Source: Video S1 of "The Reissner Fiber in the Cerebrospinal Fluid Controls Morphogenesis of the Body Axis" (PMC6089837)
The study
SCO-spondin is a protein secreted into the cerebrospinal fluid, where it assembles into a thread called the Reissner fiber. The authors made scospondin mutant zebrafish by CRISPR/Cas9 and study body shape, cilia and fluid flow in the embryos.

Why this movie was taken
It examines living cilia in the central canal of the spinal cord at 30 hours post-fertilization. Top row: control sibling. Bottom row: scospondin icm13/icm13 homozygote (frameshift allele, predicted null). Left: transmitted light (DIC), with central canal, floor plate and notochord labelled. Right: fluorescence from Tg(beta-actin:Arl13b-GFP), which marks cilia. Embryos were paralyzed with alpha-bungarotoxin and mounted on their side; rostral is left, dorsal is top. Each is a single spinning-disk optical section between trunk segments 10 and 14, taken at 17 Hz for about 28 s and played in real time. Scale bar 30 µm (per caption).

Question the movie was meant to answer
How are cilia in the central canal positioned, oriented and moving in a scospondin mutant and in a control sibling?

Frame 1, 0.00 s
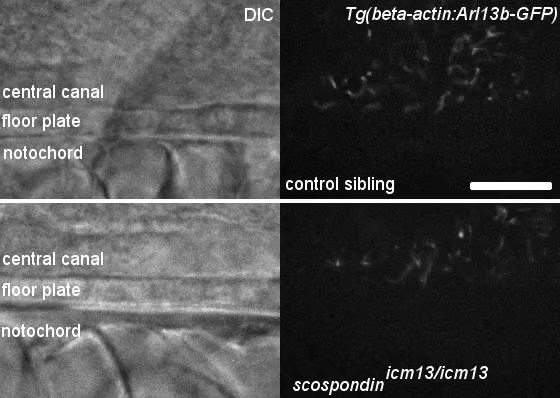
The central canal is the fluid-filled lumen of the spinal cord, lined by ciliated cells, with the floor plate forming its ventral wall and the large vacuolated cells of the notochord lying beneath. In zebrafish embryos of this age, caudally tilted motile cilia on the ventral wall are known to drive cerebrospinal fluid flow [PMC6989091]. SCO-spondin secreted into that fluid normally assembles into the Reissner fiber. This movie asks whether cilia still project and beat without SCO-spondin; bungarotoxin blocks muscle contraction, so local movement can be attributed more safely to cilia.

Both embryos have a distinct floor plate, and both build cilia that carry Arl13b-GFP dorsal to it, although the roof of the canal is not clear in the control's DIC image. In the control, a row of short, blurred cilia sits at the apical floor plate surface, at least one leaning with its upper end caudal, while sharper, curved cilia lie further dorsally. The mutant also has ventral cilia, including a long, caudally leaning pair, so losing SCO-spondin does not abolish ciliogenesis here. Fewer are visible, but one thin optical section cannot establish a real loss. The blur probably reflects beating within an exposure of up to about 59 ms, though defocus could contribute; a single frame cannot show motility. The fiber itself is unlabelled, so its presence or absence cannot be judged here.

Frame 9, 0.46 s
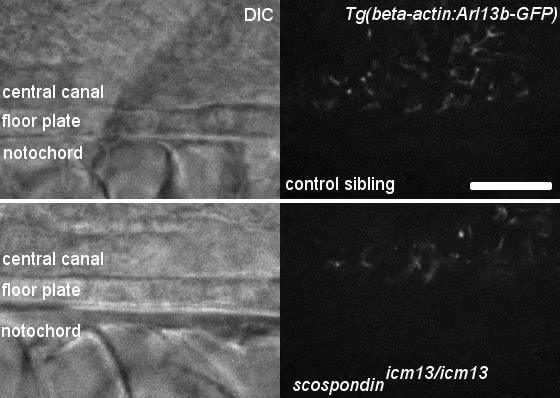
Cilia beat in both embryos, so they do not need SCO-spondin to be motile. Along the control floor plate, anchored cilia change shape from one exposure to the next: the leaning one straightens, then bends over caudally beside a neighbour that forms a separate low curve. In the mutant, the long ventral pair shifts from nearly parallel to crossed and back, while a more rostral cilium goes from a short streak to an open arc. A bright ciliary spot in the mutant and several dorsal control cilia barely move in the same exposures. Whole-embryo motion therefore cannot explain the changes, and the ventral blur now looks mostly like beating. The DIC image cannot serve as this check, because it is a single still for each embryo.

Axonemal dynein probably drives this bending. The less mobile cilia may be immotile, or may move out of the plane. Motile central canal cilia at this age have been measured at a median near 38 Hz ventrally, well above earlier estimates of 12 to 15 Hz [PMC6989091], so sampling at 17 Hz can alias the stroke; these shapes do not give a reliable frequency or rotation direction, and fluid flow is not measured here.

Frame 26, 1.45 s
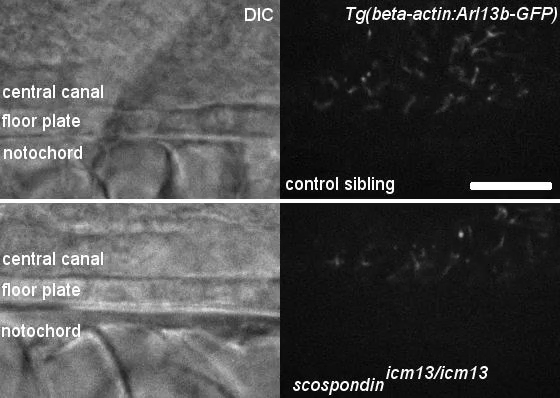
Cilia in both embryos keep beating around fixed bases, as expected if each axoneme bends while its basal body stays anchored. Along the control floor plate, one cilium lies almost flat against the apical surface, then stands more upright, leaning caudally, by the end of the interval. In the mutant, the rostral cilium alternates between an open arc and a short, flat streak, while a more caudal ventral cilium appears as a long, caudally leaning line, shortens, then appears long again. Motility and some caudal tilt therefore persist without SCO-spondin. In zebrafish floor plate, planar cell polarity is known to position basal bodies, and that system probably sets the tilt here without needing the fiber.

A bright dot above the control floor plate opens into an arc and returns to a dot, probably one cilium turning end-on to the section. Some apparently short or static cilia could thus be moving through the plane, while the mutant's bright spot still stays put.

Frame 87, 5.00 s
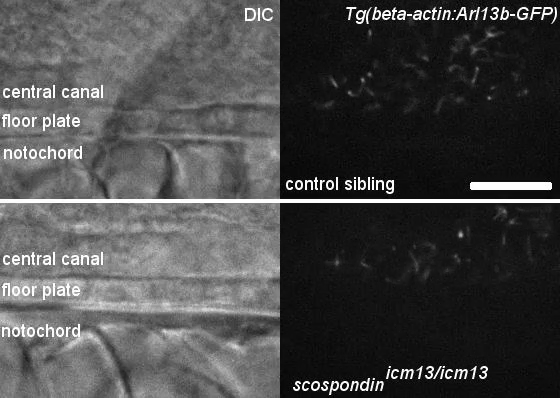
Beating is sustained in both embryos, with no sign of ventral cilia stalling or of their tilt changing lastingly, so loss of SCO-spondin does not make motility visibly run down over these seconds. On the control floor plate, one cilium swings from an upright, caudally leaning position to nearly flat, blurs, flattens again and then fades, while its caudal neighbour keeps leaning caudally as its curvature changes. In the mutant, the central ventral group alternates between branched, crossing outlines and a line with an arch above it. Several cilia probably overlap there, each at its own phase of the stroke.

One mutant profile in this group leans rostrally at its dorsal end in every exposure of this interval, as a straight line that hardly shifts while its surroundings change. Its lower end fades into the group some micrometres above the floor plate surface, so its base cannot be identified. It could be a little-moving cilium anchored dorsally or laterally rather than a ventral one with disturbed polarity. Dorsally in the control, separate spots join into a hook at 3.25 s that has broken up again by the next exposure, then re-forms and breaks repeatedly, so at least one cilium away from the floor plate surface beats too.

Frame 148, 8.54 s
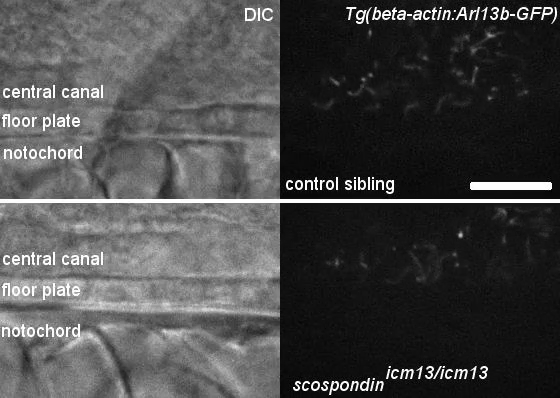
Ventral cilia in both embryos keep cycling through recurring shapes around fixed positions, as expected of a steady beat rather than a slow reorientation. On the control floor plate, the leaning cilium goes from hooked to flatter and blurred, then upright, then hooked again, with its distal part always caudal. Its caudal neighbour shows as a shallow curve along the apical surface by the end. The two flicker at different apparent rhythms, so they are separate cilia without a shared beat.

In the mutant, the central group alternates between a V, a star of crossing arms and, at the end, a rounded, faint outline beside an oblique line. Several arms converge ventrally, so at least some are probably anchored on the floor plate side. The loop could be the envelope swept by a cilium within one exposure, or two overlapping cilia. The straight, rostrally leaning profile stays in place through nearly all exposures while the loop and the ventral arms change around it. A repeatedly sampled beat phase therefore fits poorly, and a little-moving cilium with a rostral tilt fits better, though its base is still unresolved. One group in one section cannot show a general polarity defect.

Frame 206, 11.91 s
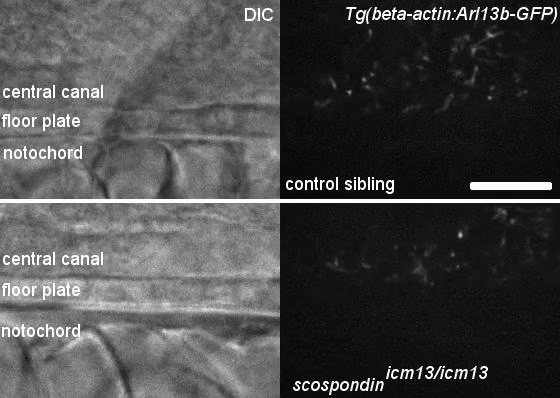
Beating continues in both embryos with no lasting change in position or tilt, so motility without SCO-spondin remains stable over this longer window. On the control floor plate, the leaning cilium alternates between flatter, broken profiles and upright arcs, then ends short and oblique; its distal part stays caudal whenever it can be followed.

In the mutant, the central ventral group passes from loop to V, forked, arched and caudally slanted outlines, then a star whose arms meet ventrally. The caudal slant is brightest at 11.33 s, where a low cilium on the rostral side of the group rises caudally from the floor plate surface. The straight rostral arm is fainter then but still present, as it is throughout the interval. The star is thus best explained as a standing, rostrally tilted profile crossed by beating cilia, at least one of which has the normal caudal tilt. The bright spot still stays put.

The control's dorsal hook breaks into dots, re-forms by 11.33 s and breaks up again by 11.91 s. It is probably one or more moving cilia crossing the plane, so motility is not confined to cilia at the floor plate surface.

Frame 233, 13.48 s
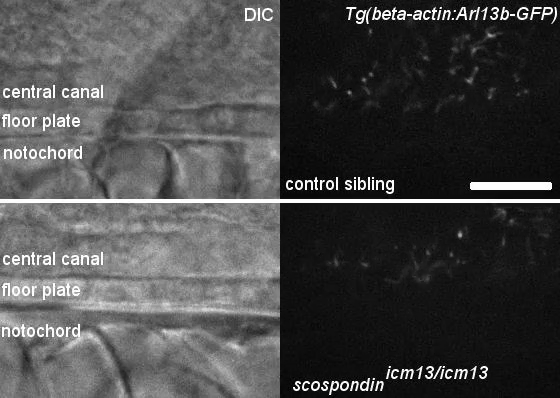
Ventral cilia keep cycling through curved shapes in both embryos, again with no lasting change in position or tilt. On the control floor plate, the leaning cilium passes from a low profile to a taller, hooked one, arches caudally at 12.95 s, flattens, then bends again, while its caudal neighbour adds a separate low curve beside its tip. The changing curvature along the leaning cilium suggests bends travelling along the axoneme rather than a rigid rod rocking at its base, although a rotating cilium seen side-on could look similar.

In the mutant, the central group goes from star to rounded loop and back to star by 12.95 s, then ends as sinuous profiles low over the floor plate, reaching both rostrally and caudally. Because the star returns, these outlines are better explained as overlapping cilia, some beating and one nearly still, than as progressive disorganization. Cilia lacking SCO-spondin thus still bend strongly, though whether they move fluid normally remains unmeasured.

The control's dorsal hook re-forms and breaks into dots again, supporting movement of at least one cilium through the section there.

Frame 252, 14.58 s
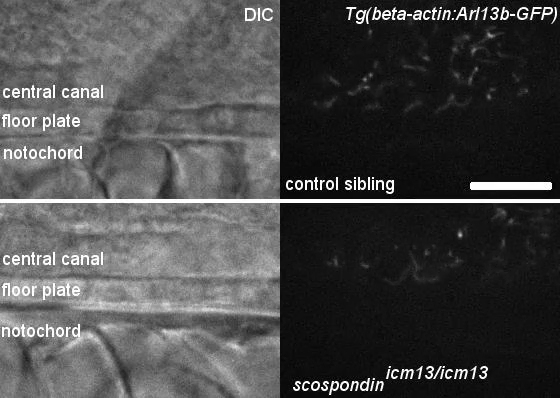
Neighbouring cilia on the control floor plate beat without an obvious fixed phase relationship. The leaning cilium and the next one rostrally both stand upright at 13.65 s, but at 13.83 s the leaning one arches tall and caudally while its neighbour lies nearly flat. By 14.58 s the neighbour is oblique and the leaning cilium is low and straight, its distal end still caudal and meeting the shallow curve of the next cilium caudally. Each axoneme probably keeps its own rhythm, with little hydrodynamic locking, although a few samples from one section cannot exclude weak coupling.

In the mutant, the central group again goes through V, cup and star outlines, then ends with the straight rostral arm above low curves that spread both ways. This arm is present in every exposure of the interval, so it is not a beat phase that comes and goes; a little-moving, rostrally tilted cilium is more likely. The low curve on its rostral side rises caudally and changes shape, probably another floor plate cilium beating with a caudal tilt. Motility without SCO-spondin is still sustained, with no lasting change in position.

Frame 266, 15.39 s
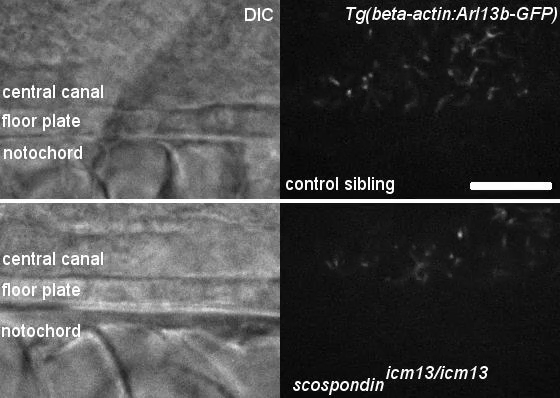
Cilia keep beating around fixed positions in both embryos, so motility without SCO-spondin continues unchanged. On the control floor plate, the leaning cilium rises from a low profile to a tall, sinuous one by 14.87 s, stays tall to 15.10 s and lowers again, its distal part always caudal. Its rostral neighbour alternates between low and oblique shapes before bowing into an arc at 15.28 s, still without an obvious fixed phase between them.

In the mutant, a faint loop appears beside the straight rostral arm by 14.99 s, followed by star-like outlines and finally a compact curl low over the floor plate. The arm itself stays visible and in place throughout, so the loop and curl come from other cilia that beat around it. Just caudal to the group, an oblique, caudally leaning line shows at 15.10 s and is gone again within a few exposures.

The control's dorsal hook breaks into dots, re-forms by 14.99 s and breaks again by 15.39 s, so motile cilia probably also lie away from the floor plate.

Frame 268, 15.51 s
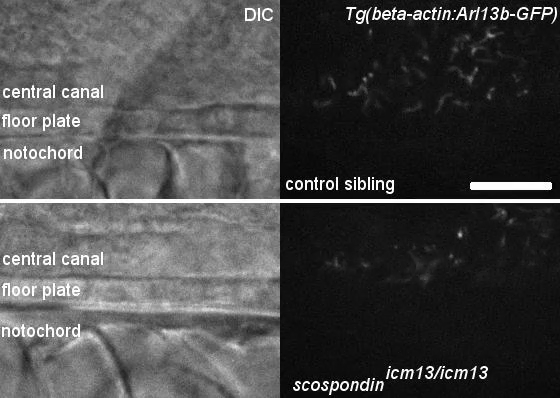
Cilia in both embryos rebuild their shape within about 0.12 s, so the beat is fast compared with the sampling, and it continues with or without SCO-spondin. On the control floor plate, the leaning cilium goes from a short oblique streak through a longer caudal extension to a clear S with its distal part arched caudally, again more like an axoneme with travelling bends than a rigid rod. Its rostral neighbour changes from an upright arc to a blur and then a low, oblique line.

Further rostrally in the control, a bright dot lengthens into a streak beside its neighbouring spots, which strengthens the idea that some dots are cilia seen end-on.

In the mutant, the compact curl smears out, then becomes a faint cup with arms spreading from a ventral base. Several cilia probably overlap there, blurred by movement within each exposure. The nearby bright spot stays put, so tissue drift cannot explain this change.

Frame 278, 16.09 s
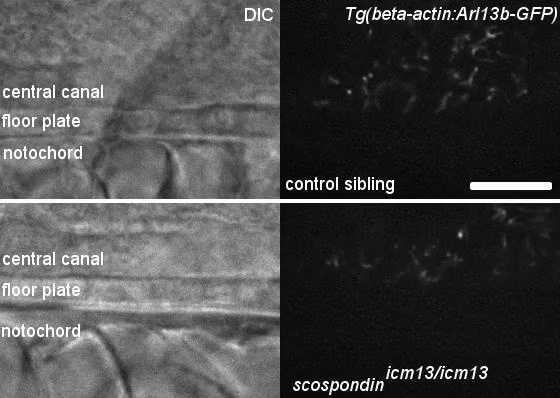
Beating continues in both embryos, and in the mutant the ventral cilia now separate into several profiles. At 15.68 s a curved profile in the central group stands rostral to a separate, long, nearly straight cilium that leans caudally from the floor plate side. By 15.74 s that line has shrunk to spots; a Y-shaped outline remains at 15.80 s, then a broad wave forms by 15.98 s and breaks into faint, low curves. The rostral arm of the Y is the straight profile that has held its place since early in the recording, so the star and Y outlines are probably composites of this little-moving cilium and beating neighbours. The caudally leaning line recurs at the place where one stood at 1.45 s, so a ventral cilium can repeatedly take up a caudal lean without SCO-spondin.

On the control floor plate, the leaning cilium varies between S-shaped and straighter profiles but keeps its caudal lean, while its rostral neighbour goes from low to upright, low and upright again. Further rostrally, the streak collapses to a dot at 15.92 s, lengthens at 15.98 s and is a dot again at 16.09 s. This repeated switch strengthens the reading of one motile cilium turning end-on, or sweeping through the section.

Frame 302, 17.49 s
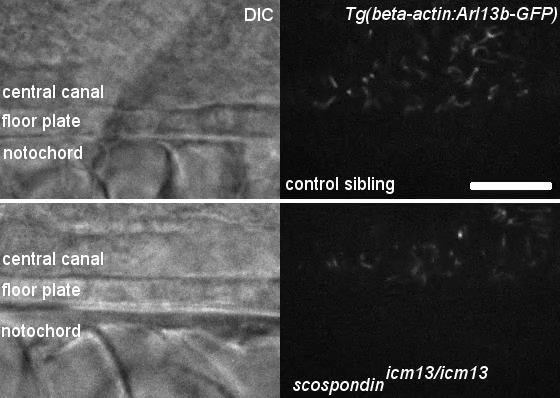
Cilia keep beating around stable bases in both embryos, with no lasting change in tilt, so ciliary motility without SCO-spondin shows no sign of running down. On the control floor plate, the leaning cilium passes through S-shaped, faint oblique and sharply arched profiles and ends low, running into the curve of its caudal neighbour, its distal part still caudal. Its rostral neighbour alternates between hooked and nearly flat. Between that neighbour and the spots further rostrally, a broad, faint arch shows, clearest at 16.79 and 17.02 s; it is probably the path swept by one or more long cilia within an exposure. The control's bright dot opens into a hook at 16.56 and 17.25 s and closes again each time, as expected of a repeating stroke.

In the mutant, the rostral lean dominates the central group at 16.32 s; arms fan from a ventral point by 16.79 s, and a faint arch forms at the end. The straight rostral arm stays in place under all three outlines, so what changes is the set of cilia beating beside it, and its rostral tilt is a standing feature of this section. The rostral mutant cilium still alternates between a short streak and an open arc.

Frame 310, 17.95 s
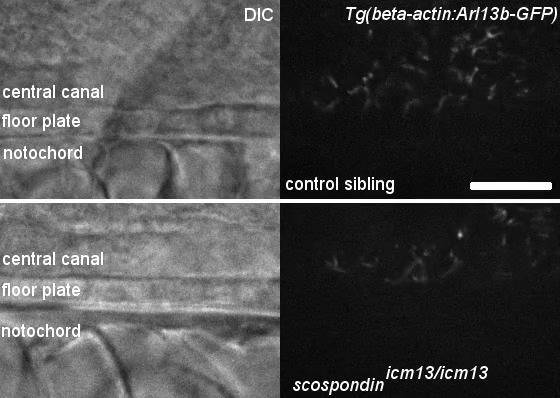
Beating continues in both embryos, and the mutant's caudal lean recurs just caudal to the central group. There, a profile that was only short spots at 17.49 s becomes a long oblique line from 17.78 s, its dorsal end caudal, and it still leans that way at 17.95 s. A similar line has come and gone at this place since the first seconds, so it is one recurring posture of a beating cilium. If it is anchored on the floor plate side, as it appears, this argues against a general reversal of tilt without SCO-spondin. The central group itself passes from a rostrally leaning curve at 17.54 s through a fork and an arch to crossing arms, again fitting beating cilia that overlap the standing rostral arm.

On the control floor plate, the leaning cilium rises from a low profile into an S, and its distal part remains caudal. Its rostral neighbour goes from flat to oblique, flat again, then hooked. The control's bright dot lengthens at 17.54, 17.78 and 17.95 s and shortens in between, probably repeated passage of a beating cilium through the section; 17 Hz sampling still hides its true frequency.

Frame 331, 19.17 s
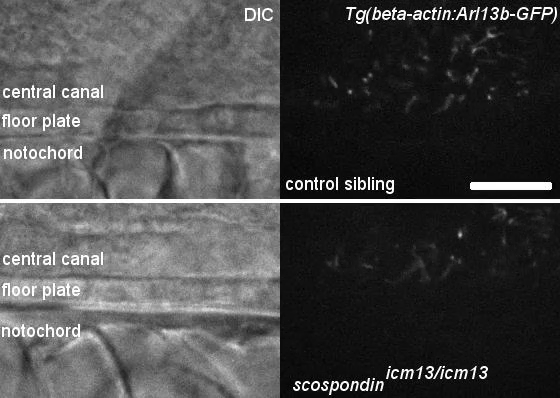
Beating goes on in both embryos from unchanged positions, and the mutant cilium just caudal to the central group keeps returning to a caudal lean. The long oblique line at 17.95 s is reduced to spots at 18.12 s, shows briefly as a shorter line at 18.59 s, and is clear again at 19.17 s with its dorsal end caudal. Its flicker runs together with that of the ventral part of the central group, so its base probably lies there, on the floor plate side, and the lean is a repeated posture without SCO-spondin. The central group goes from crossing arms through a compact loop at 18.36 s to a broad wave and a forked outline, again consistent with overlapping cilia.

On the control floor plate, the leaning cilium and its rostral neighbour are both upright at 17.95, 18.59 and 19.17 s and both low at 18.12 s, but at 18.76 s only the neighbour is flat. Their tilts are not correlated over the recording so far, so such coincidences are what two independently beating cilia would give, although 17 Hz sampling could hide a weak coupling.

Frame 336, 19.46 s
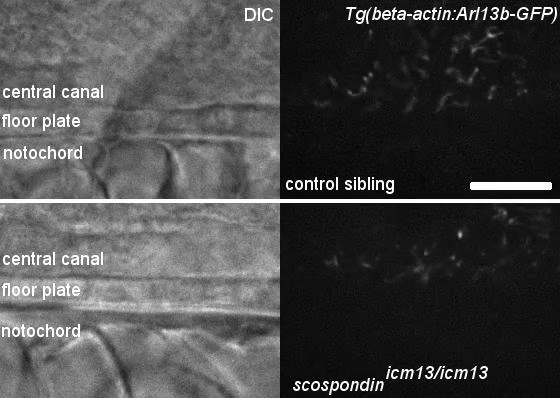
Cilia keep beating in both embryos, and one control cilium now shows a clear rhythm. Above the floor plate, the bright dot lengthens into a streak, opens into a hook and closes to a dot at 19.34 s, then repeats the same order to end as a hook. This cycle of about three samples strengthens the case for one periodically beating cilium. It does not give the beat rate: at 17 Hz the same sequence fits about 6 or 11 Hz, and also faster beats nearer the 30 to 40 Hz reported for this canal [PMC6989091].

On the control floor plate, the leaning cilium forms a caudally arched S at 19.23 s, lowers, stands tall at 19.34 s and ends in a similar S. Its rostral neighbour is low while it stands tall, so any coupling between them is not a fixed synchrony.

In the mutant, the caudally leaning line persists at 19.23 s, shortens and is reduced to spots by 19.40 s, again probably leaving the section. The central group passes from a fork through a tall arch to a low star, so bending without SCO-spondin remains vigorous.

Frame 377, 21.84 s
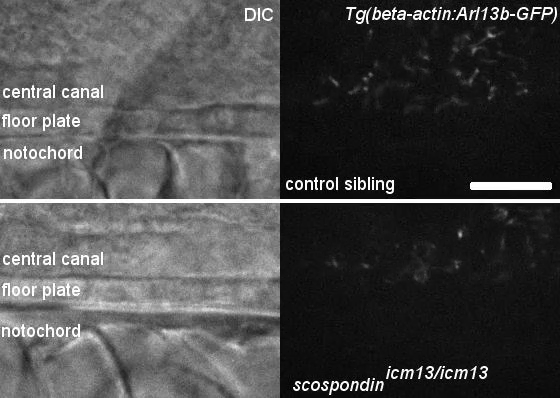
Cilia keep beating from fixed bases in both embryos, and the mutant's central group now shows a ventral base more clearly. At 19.87 s two arms curl apart above one stem on the floor plate side; the outline then drops low, forks again at 20.68 and 21.03 s, and ends as a loop over a compact base. One arm of these forks is the straight rostral arm, which stays in place while the other arm and the base change. The forks are therefore better read as a little-moving cilium beside one or more beating ones than as one cilium whose exposure records both extremes of its stroke. Just caudal to the group, a short oblique profile leans caudally again at 21.03 s between spot-like phases, supporting a recurring caudal posture without SCO-spondin.

On the control floor plate, the leaning cilium is tall at 21.03 s while its rostral neighbour lies flat, yet both stand oblique at 21.44 s, so they hold no fixed phase. The faint arch rostral to them returns at 21.84 s, probably another swept path.

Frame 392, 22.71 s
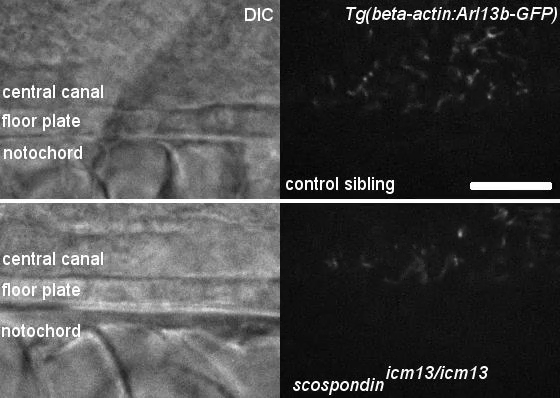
Cilia keep beating from stable positions in both embryos, and the mutant cilium just caudal to the central group again looks anchored ventrally. Its profile goes from a spot to a long, caudally leaning line at 22.13 s, shortens by 22.42 s, then returns at 22.71 s as a sinuous line rising caudally from close to the apical floor plate surface. A floor plate cilium can thus probably adopt the normal caudal tilt and bend along its length without SCO-spondin. In the central group, the straight rostral arm is still in place at 22.31 and 22.42 s and remains when the outline spreads into a peak with a low rostral arm. That low arm itself rises caudally from the floor plate surface, so it is probably a second ventral cilium with a normal tilt; the base of the straight arm is still unresolved.

On the control floor plate, the leaning cilium and its rostral neighbour are both upright at 21.96, 22.31 and 22.54 s, and the neighbour is low when the other extends caudally in between. Over the recording so far their tilts show no overall correlation, so this run is probably chance agreement between independent beats rather than locking, although sampling limits the test.

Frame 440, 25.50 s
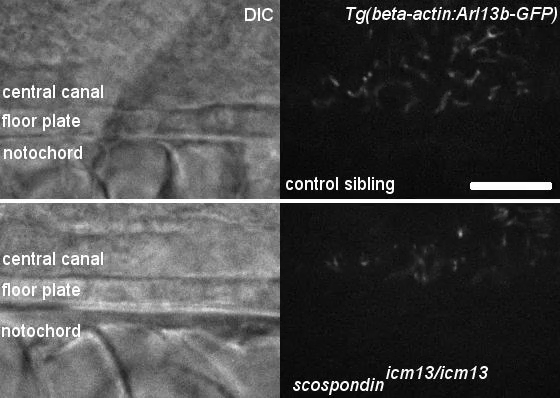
Cilia keep beating from unchanged positions in both embryos almost to the end of the recording, so motility without SCO-spondin does not run down here. On the control floor plate, the leaning cilium is tall at 23.18 and 25.04 s and lower and extended caudally at 24.11 s, its distal part still caudal. Its rostral neighbour is upright with it at 23.18 s but low at 25.04 s, so any coupling is not fixed. The faint arch rostral to them opens into a broad, nearly closed loop at 25.50 s, probably a path swept within one exposure, though two curved cilia could also outline it.

In the mutant, the central group goes from crossing arms to a Y on a ventral stem at 25.04 s, then a compact cluster. The oblique profile caudal to it recurs at 23.64 s beside spots that persist without it. I had read those spots as this cilium shortened, but they may be separate, less mobile cilia, with the beating one leaving the section.

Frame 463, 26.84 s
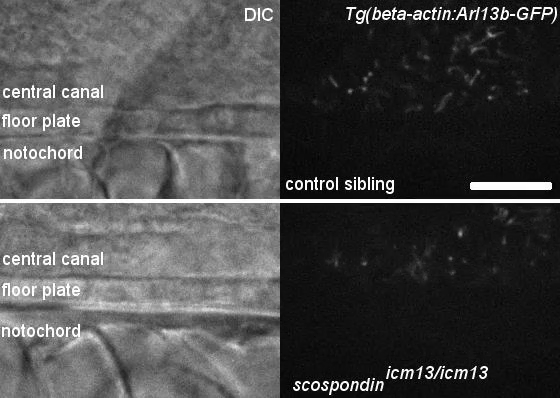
Cilia keep beating from unchanged positions in both embryos, so motility and a recurring caudal lean persist without SCO-spondin through nearly the whole recording. On the control floor plate, the leaning cilium flattens by 25.97 s, rises again by 26.14 s and stays caudally tilted. Its rostral neighbour is low with it at 25.97 s and upright with it at 26.37 s, but flat beside it at 26.61 s, so they still hold no fixed phase. The broad loop is gone by 25.73 s, as expected of a path swept by a moving cilium. The control's bright dot opens into a hook and closes again at 26.37 and 26.84 s.

In the mutant, the central group goes from a low wave to a Y, a fan and a star. Just caudal to it, a short caudal slant at 25.73 s gives way to spots that vary in number and spacing. That favours at least some being points where a bent, beating cilium crosses the section, so my suggestion of separate, less mobile cilia is weaker, though not excluded.

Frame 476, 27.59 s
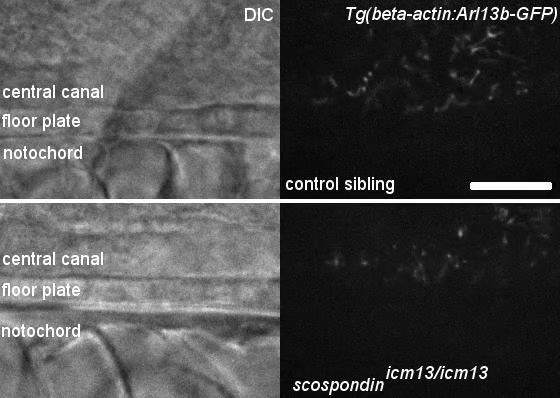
Cilia still beat from unchanged positions in both embryos as the recording closes, so without SCO-spondin motility is sustained. On the control floor plate, the leaning cilium lowers at 27.19 s, so that it seems to run on into the curve of its caudal neighbour, rises into an arch by 27.36 s and ends low again, with its distal part caudal. Its rostral neighbour is flat, then upright, then low over the same samples, so the two sometimes rise and fall together without a fixed phase. The faint arch rostral to them flashes up at 26.95 s and is gone by 27.07 s, again like a swept path.

In the mutant, the central group passes from star to loop to fork around the standing rostral arm. Just caudal to it, an oblique, caudally leaning line shows at 27.07 s and again at 27.59 s, while spots remain beside it, so at least some spots probably belong to other cilia.

Ciliogenesis, beating and some caudal tilt thus do not require SCO-spondin here. Subtle differences in frequency, cilium number or flow remain untested.

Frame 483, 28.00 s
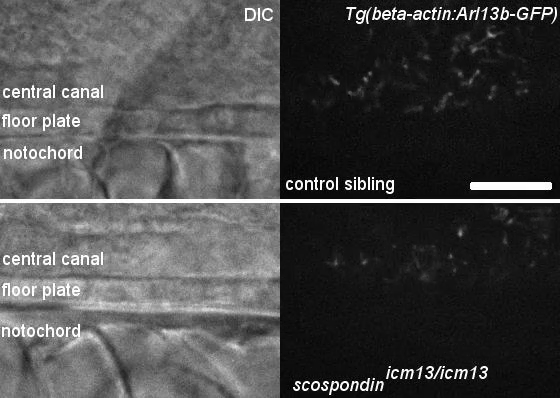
Cilia beat from unchanged positions to the last exposure in both embryos, so motility persists without SCO-spondin for the whole recording. In the mutant, the central group goes from a fork to a bent stem, is crossed by a bright caudal slant at 27.88 s, and then spreads into a broad crossing outline. The straight rostral arm is there in each of these exposures, fainter beside the slant at 27.88 s and clear at 27.94 s. It has therefore stood almost still from start to finish while its neighbours beat, which argues against reading it as one phase of a stroke. It is probably a little-moving cilium with a rostral tilt, of unknown cell type because its base is not resolved. The oblique cilium just caudal to it fades by 27.71 s while spots remain, probably because it leaves the section.

On the control floor plate, the leaning cilium rises, arches, extends low and caudally at 27.94 s and stands tall again at 28.00 s. Its rostral neighbour rises with it at first but ends nearly flat, so they hold no fixed phase. The control's bright dot closes at 27.65 and 27.94 s, about five samples apart, so its three-sample cycle is not strict and remains no measure of beat frequency.

